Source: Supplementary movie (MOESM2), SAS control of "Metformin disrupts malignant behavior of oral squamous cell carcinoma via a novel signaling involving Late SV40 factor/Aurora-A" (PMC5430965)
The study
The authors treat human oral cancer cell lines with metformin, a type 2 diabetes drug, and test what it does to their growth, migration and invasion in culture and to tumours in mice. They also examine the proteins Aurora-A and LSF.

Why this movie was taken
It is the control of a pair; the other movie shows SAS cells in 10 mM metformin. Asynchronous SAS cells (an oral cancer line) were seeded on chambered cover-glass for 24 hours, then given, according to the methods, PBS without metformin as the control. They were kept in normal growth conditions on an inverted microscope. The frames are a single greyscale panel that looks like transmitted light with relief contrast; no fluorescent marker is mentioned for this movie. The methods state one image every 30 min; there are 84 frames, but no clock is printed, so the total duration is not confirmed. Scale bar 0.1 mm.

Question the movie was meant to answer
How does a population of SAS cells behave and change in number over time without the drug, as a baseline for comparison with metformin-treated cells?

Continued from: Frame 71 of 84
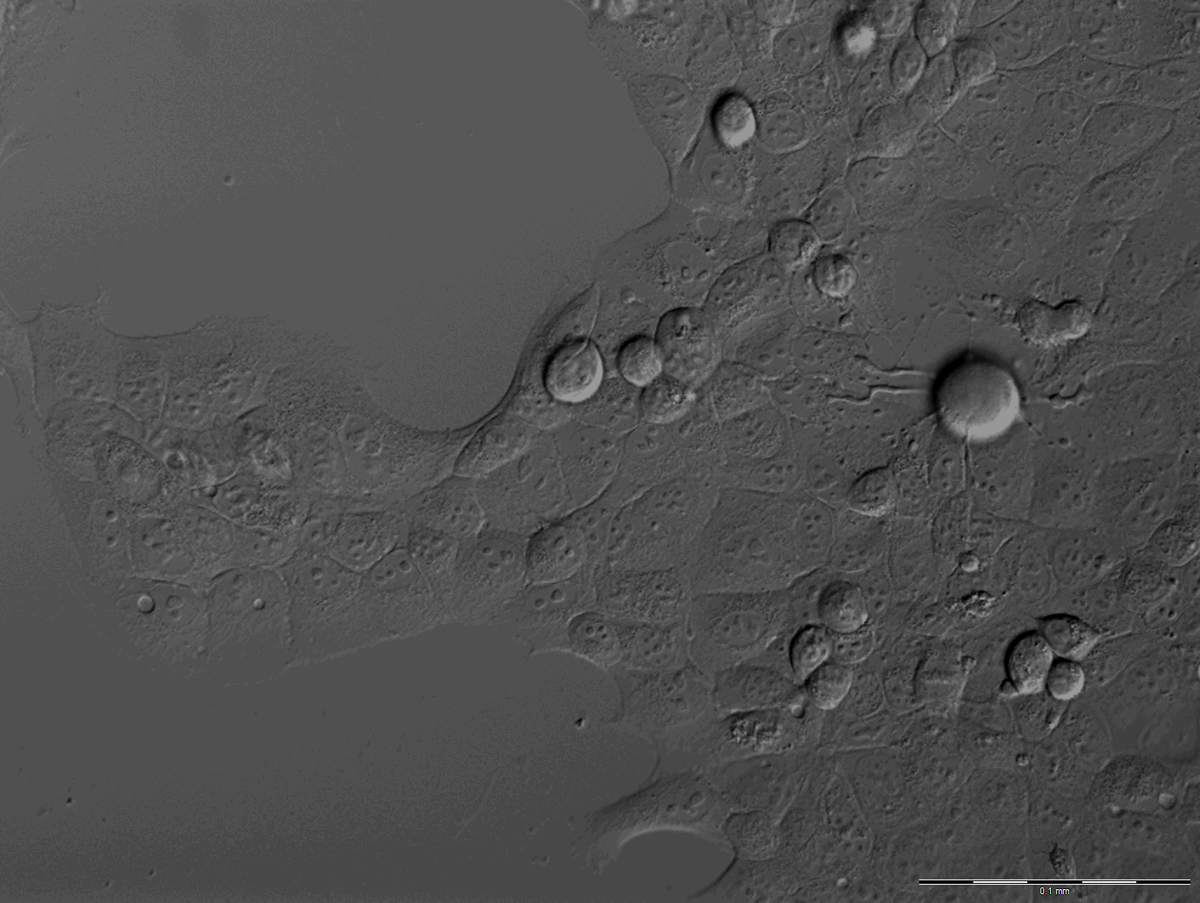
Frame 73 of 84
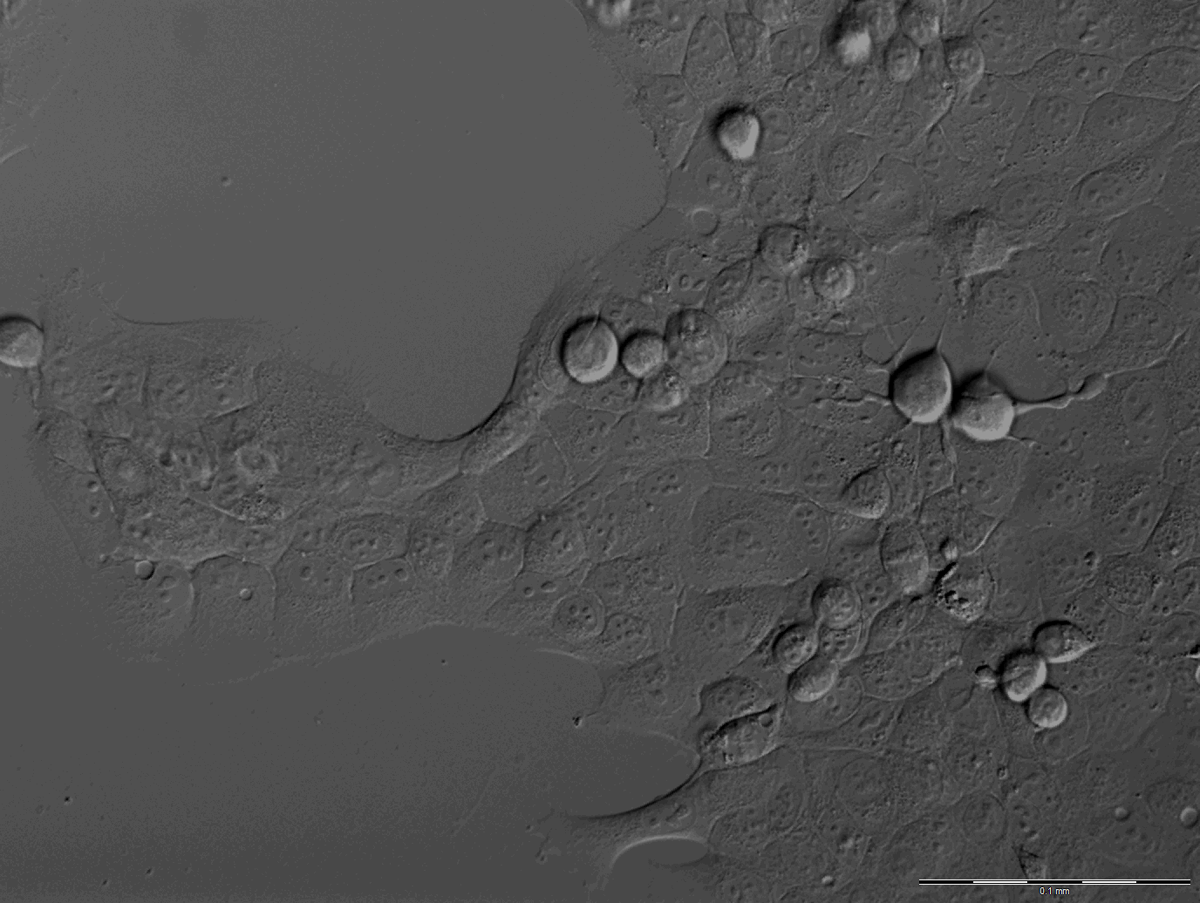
The giant cell has divided, so its slow rounding was mitosis rather than arrest. Its sphere elongates with a shallow notch, and one frame later (about 30 min) two similar-sized daughters, each about 23 µm wide, lie side by side. Collapse to separation took about 3 h, against about 1 h for many smaller cells. A larger, probably polyploid chromosome set may take longer to satisfy the spindle checkpoint, although accurate segregation cannot be judged here. Retraction fibres still anchor both daughters. The division axis roughly follows the fibres on the left and right, and in other cultured cells such fibres help orient the spindle.

The bilobed cell above it has flattened, leaving nucleated cells at its site, consistent with completed division. Below the giant cell, an oval cell now shows a band across its middle, probably a metaphase plate, and a granular neighbour is thickening. A granule-rich cell at the lower rim retracts, and a round cell appears at the left island's edge; both outcomes are open. The long-rounded cell is still undivided after about 12.5 h.

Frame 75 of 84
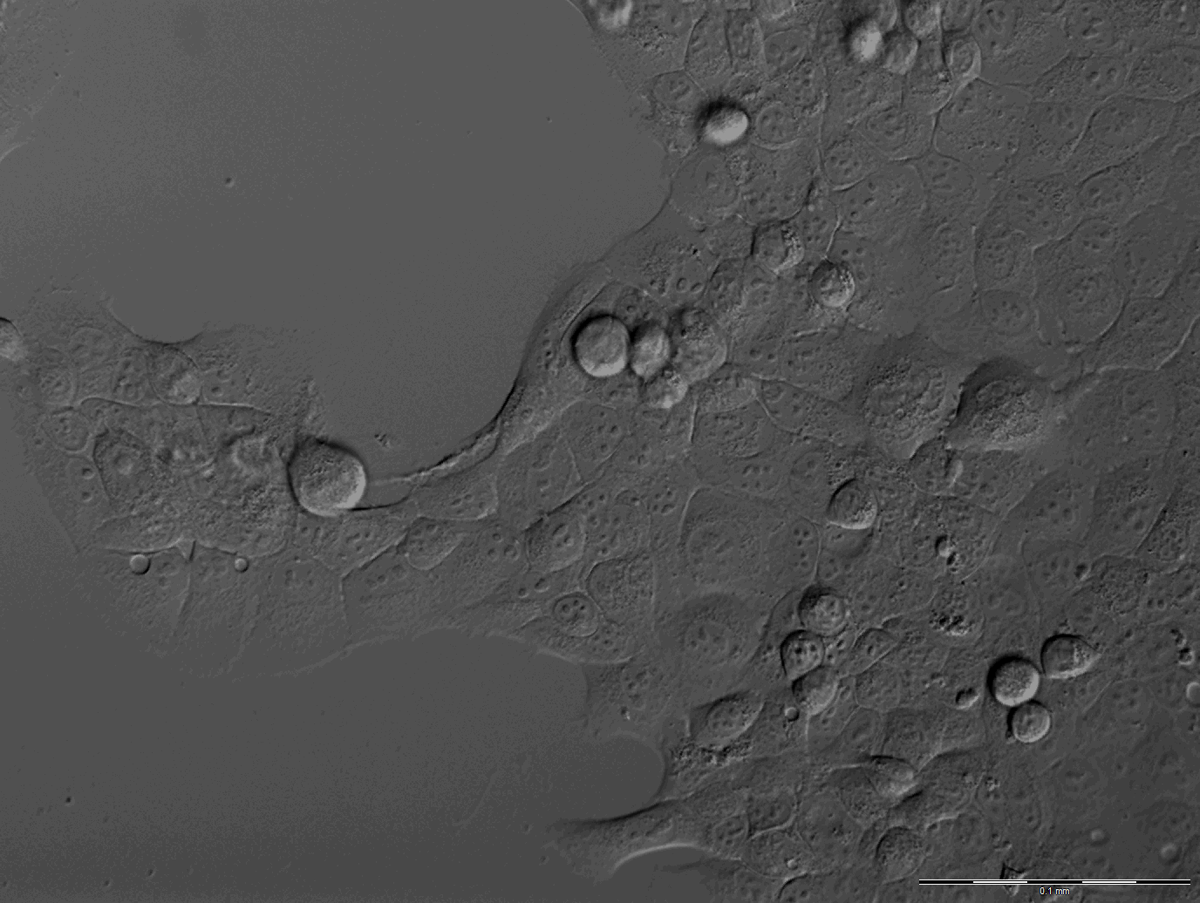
The giant cell's division now looks complete: its daughters regain adhesion and begin to rebuild flat cell bodies. The left one lowers first. About 30 min later both are broad and granular, pressed together along a shared border, with a large nucleus discernible in the left one. Respreading thus takes about 1 h here, much faster than the roughly 3 h from collapse to separation, so mitosis was the slow step. They refill much of the space their mother gave up.

The banded cell below is replaced by flat, nucleated cells within one frame, supporting metaphase followed by rapid division. The round cell at the left island's edge becomes two small spheres, then flattens. The granule-rich lower-rim cell also respreads, without a clear division.

A broad rim cell beside the bridge collapses within 30 min into a sphere about 27 µm wide, trailing a tether along the rim; mitotic entry is likely but unproven. The persistently rounded rim cells still do not divide, so arrest or death remains possible.

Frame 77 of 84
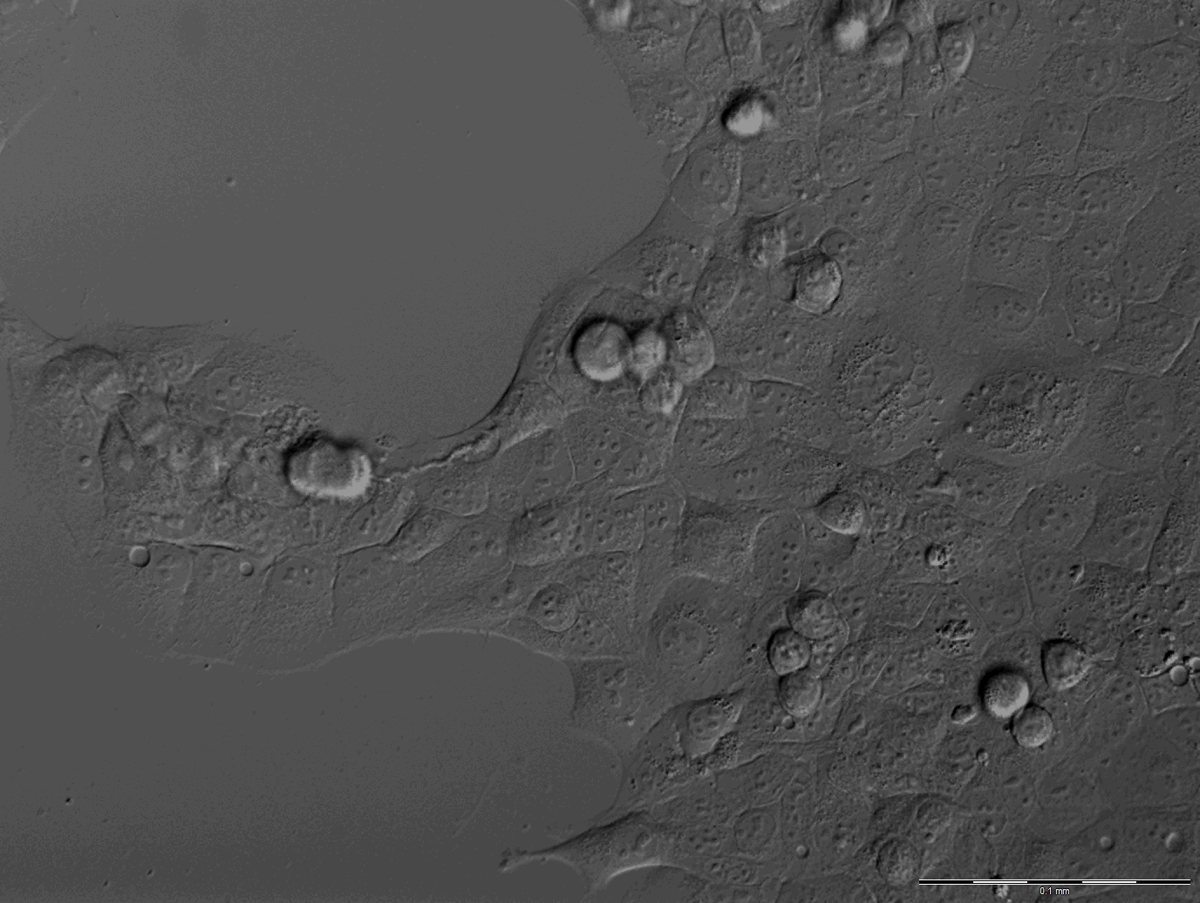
The giant cell's daughters have now flattened back into the monolayer, so this large cell's slow mitosis ended with two attached, living cells. Both lie broad and thin about 1 h after they were pressed together as thick bodies, with granules gathered around their nuclear regions. Several smooth, round outlines of differing size crowd these regions. They may be vacuoles, but micronuclei or lobed nuclei from uneven segregation are possible, and unlabelled chromatin cannot settle this.

The collapsed bridge-rim cell was probably mitotic, as I suspected. It stays a near-sphere for one frame, then elongates along the rim with blebbing, lobed ends, consistent with late anaphase or early cytokinesis about 1 h after rounding. Two daughters are not yet separate.

The lower rim advances about 15 µm into free glass while its leading cell draws out a pointed tip, consistent with traction there. The piled cells keep visible nucleoli, so they are in interphase but poorly spread. The long-rounded cell, after about 15 h, has lost its smooth outline and become irregular without a furrow, so it is probably failing. A second, larger sphere farther along the rim, the cell that rounded beside the bridge about 5 h ago, has not divided either.

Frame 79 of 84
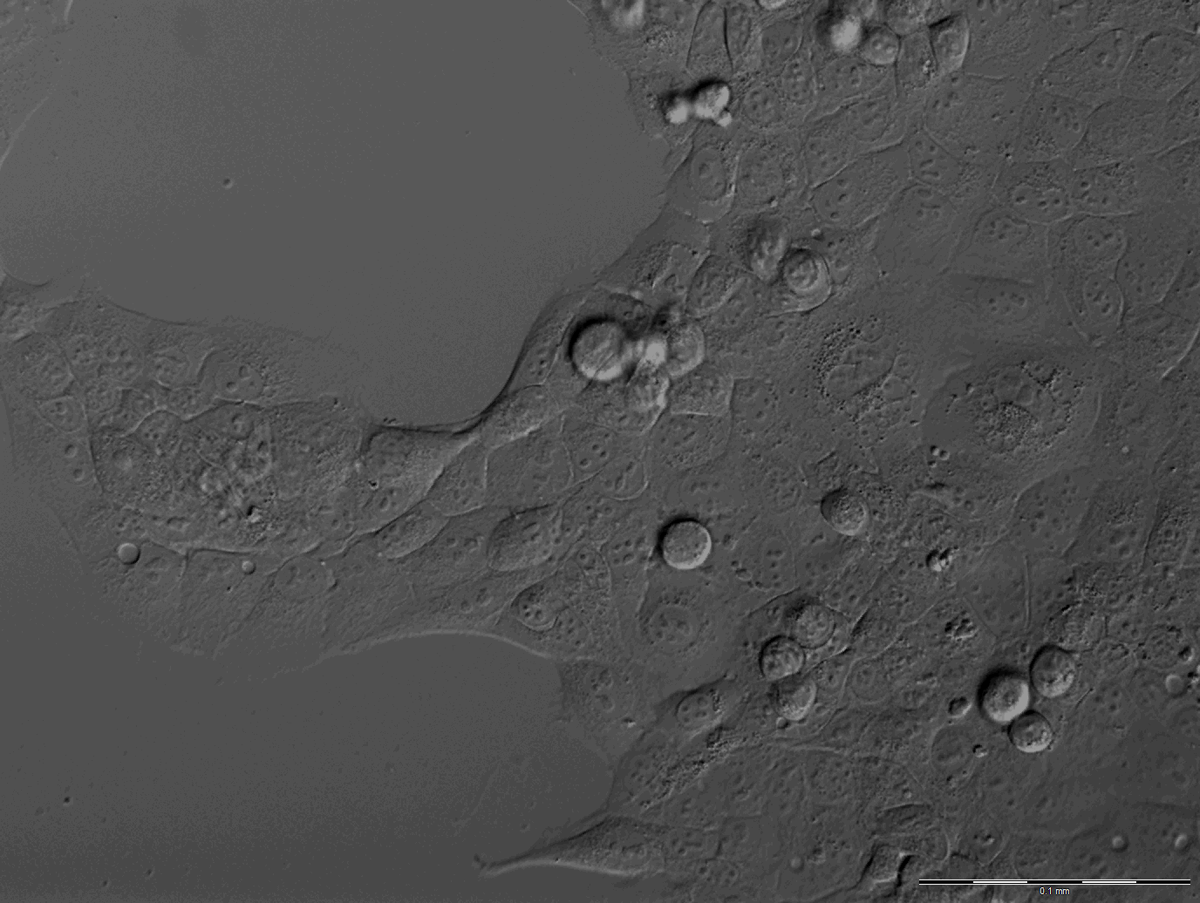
The bridge-rim cell has divided along the rim, and its daughters help rejoin the left island to the main sheet. Its lobed body gives way within one frame to a flattening granular cell on the island side and a thick body drawn along the rim. By the next frame that body has spread into a broad cell tapering into the bridge, so furrowing to respreading took about 1 h. Raised cells in the left island also flatten to show intact nuclei, and the giant cell's right daughter broadens further.

Another cell is probably entering mitosis: a flat, angular cell in the central sheet thickens, then becomes a smooth sphere about 19 µm wide, all within 1 h.

The long-rounded cell reaches an abnormal end. After about 16 h round it splits into bright bodies of unequal size, with no flat daughters. Fragmentation in cell death is likely, perhaps after failed mitosis, since cells held in mitosis often die there or slip out undivided (PMC3006339); abnormal cytokinesis with blebbing is also possible. The second sphere, farther along the rim, stays smooth and undivided after about 6 h. At lower right, the angular cell rounds again, outcome open.

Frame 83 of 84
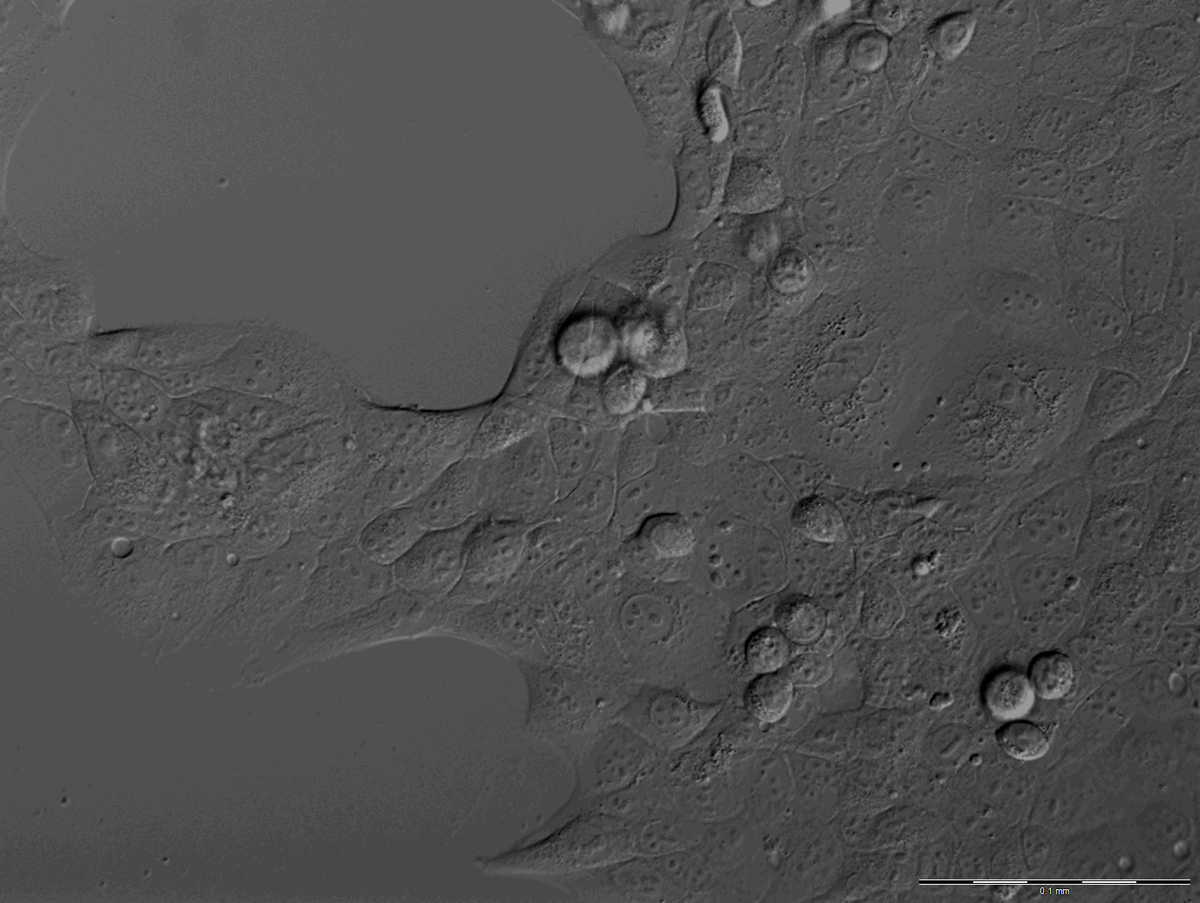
Division is still quick this late, so growth is not visibly stalling as the sheet fills. The smooth central sphere becomes a smaller blebbing body with a second piece out of focus above it, within about 1 h of becoming spherical, probably cytokinesis tilted away from the glass. Two frames later one low body is respreading, but I cannot securely follow the second daughter. To the right of the giant cell's daughters, a rounding cell shows a band or cleft within one frame and is spreading again in the next. Above it, another rounds, becomes clustered small bodies, then flattens, with each step taking about 30 min.

The fragments of the long-rounded cell draw back into one small sphere, then an elongated, refractile body. Irreversible fragmentation is therefore less certain than I suggested, though it has neither spread nor clearly divided, and dying remains likely. The second sphere, near the bridge, is undivided after about 8 h.

The lower-right angular cell partly flattens again, so its rounding was transient. The concave lower rim fills in by roughly 10 µm, while the tip of its leading cell stays almost in place, so cells behind the tip are now doing most of the spreading.

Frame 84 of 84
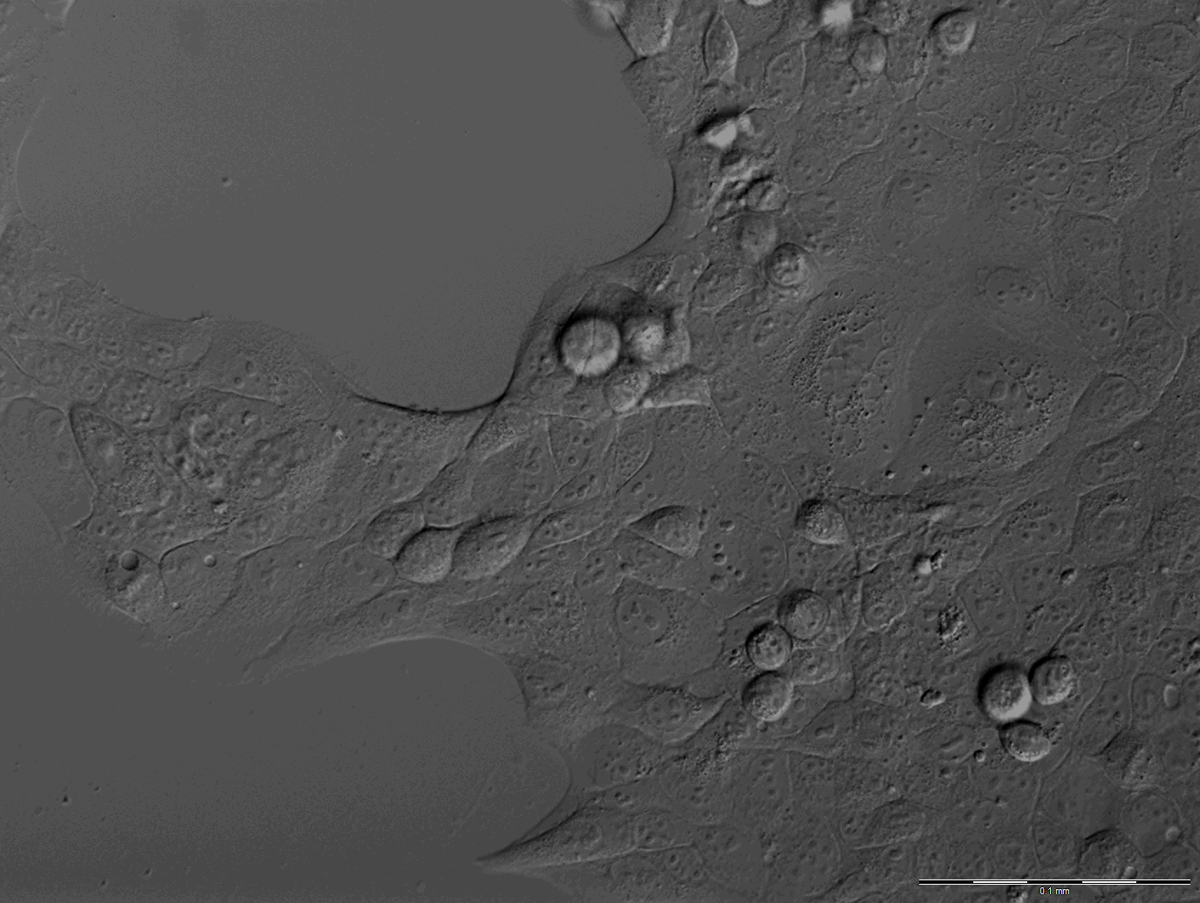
The population ends the movie still dividing, reshaping and claiming glass. In the central sheet, the low body left by the tilted division spreads within this frame into an angular cell with a visible nucleus, supporting exit from mitosis; its sister remains untraced. The left island's upper rim flattens into the corner of the large gap, probably by lamellar protrusion. Two neighbours near the bridge thicken and a cell at the lower right rounds, so further divisions are possible but unproven.

At the upper rim, the shrunken body left by the long-rounded cell becomes irregular and bright again, and the broad cell below it is replaced by crumpled folds and a small rounded body. Death, blebbing contraction or division could explain the latter. The sphere near the bridge, about 21 µm wide, is undivided after about 8.5 h, as is one in the lower-right cluster after about 6 h.

Overall, untreated SAS islands became a largely continuous sheet over roughly 41.5 h, if the stated interval holds, through mostly rapid divisions, immigration and spreading. A few arrested or struggling cells also belong in the baseline for metformin.

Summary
SAS cells expand by combining division with collective spreading. Each dividing cell rounds, separates and respreads between neighbours that keep their contacts, while rim lamellae pull the sheet over free glass. At the stated 30 min interval, about two dozen cells in separate islands (0 h) began dividing and exchanging neighbours by 5.5 h. The islands met by about 11 h, and a cluster of divisions had run through the joined sheet by 16.5 h. By 21.5 h a broad sheet was linked to the left island by a cellular bridge. Most readable mitoses took about 1 h or less from rounding to separation, some about 2 h, though respreading sometimes lagged.

From about 23 h a few cells stayed round for many hours, while others kept dividing. Between 29 and 31.5 h part of the sheet drifted about 12 µm toward the left island. A giant cell rounded at 33 h, separated at 36 h and its daughters had flattened by 38 h. At about 39 h one cell that had been round for some 16 h broke up, probably dying. At 41.5 h the cells formed a largely continuous sheet, with gaps still open.

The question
The movie answers this partly. It clearly shows that untreated SAS cells proliferate, stay cohesive and colonise glass: compare frames 1, 23, 44 and 84, and divisions in frames 5–7, 27, 40 and 73. Cell number rises from about two dozen to probably well over a hundred, with little clear death. However, cells also migrate into view, especially in the first half (frames 12–44), so this gain is not a division rate or doubling time. Some rounded cells have unresolved fates (frames 67–84). One field, no printed clock and no replicate make it a qualitative baseline. It cannot show metformin's effect, or Aurora-A or LSF activity.

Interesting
1. The giant cell took about 3 h from collapse to two daughters, against about 1 h for many others (frames 67–73). Polyploidy could delay chromosome alignment, and a route to it may be visible: one furrowed pair merged back into a single sphere (frames 69–71). I am confident of the giant division and its slowness, but not of ploidy or segregation; round outlines in the daughters could be vacuoles or micronuclei. Histone and tubulin reporters with DNA-content measurement would test this.

2. A few cells remained round for hours. One, followed frame by frame, stayed round for about 16 h, then broke into unequal bodies and did not respread (frames 47–84); another, nearer the bridge, stayed spherical for about 8.5 h to the end (frames 67–84). Mitotic arrest ending in death, loss of adhesion or slow death could explain this. Persistence is secure, the cause is not. A histone reporter, cyclin B1 and a caspase sensor would separate them.

3. Some raised cells stayed poorly spread while showing interphase nucleoli (frames 44–77), including a rounded cell at the upper rim that could be mistaken for mitotic. Crowding may squeeze daughters onto or between neighbours, or adhesion may be weak. I am moderately sure they are interphase, unsure why. Confocal z-stacks with membrane and paxillin markers, at several seeding densities, would test this.

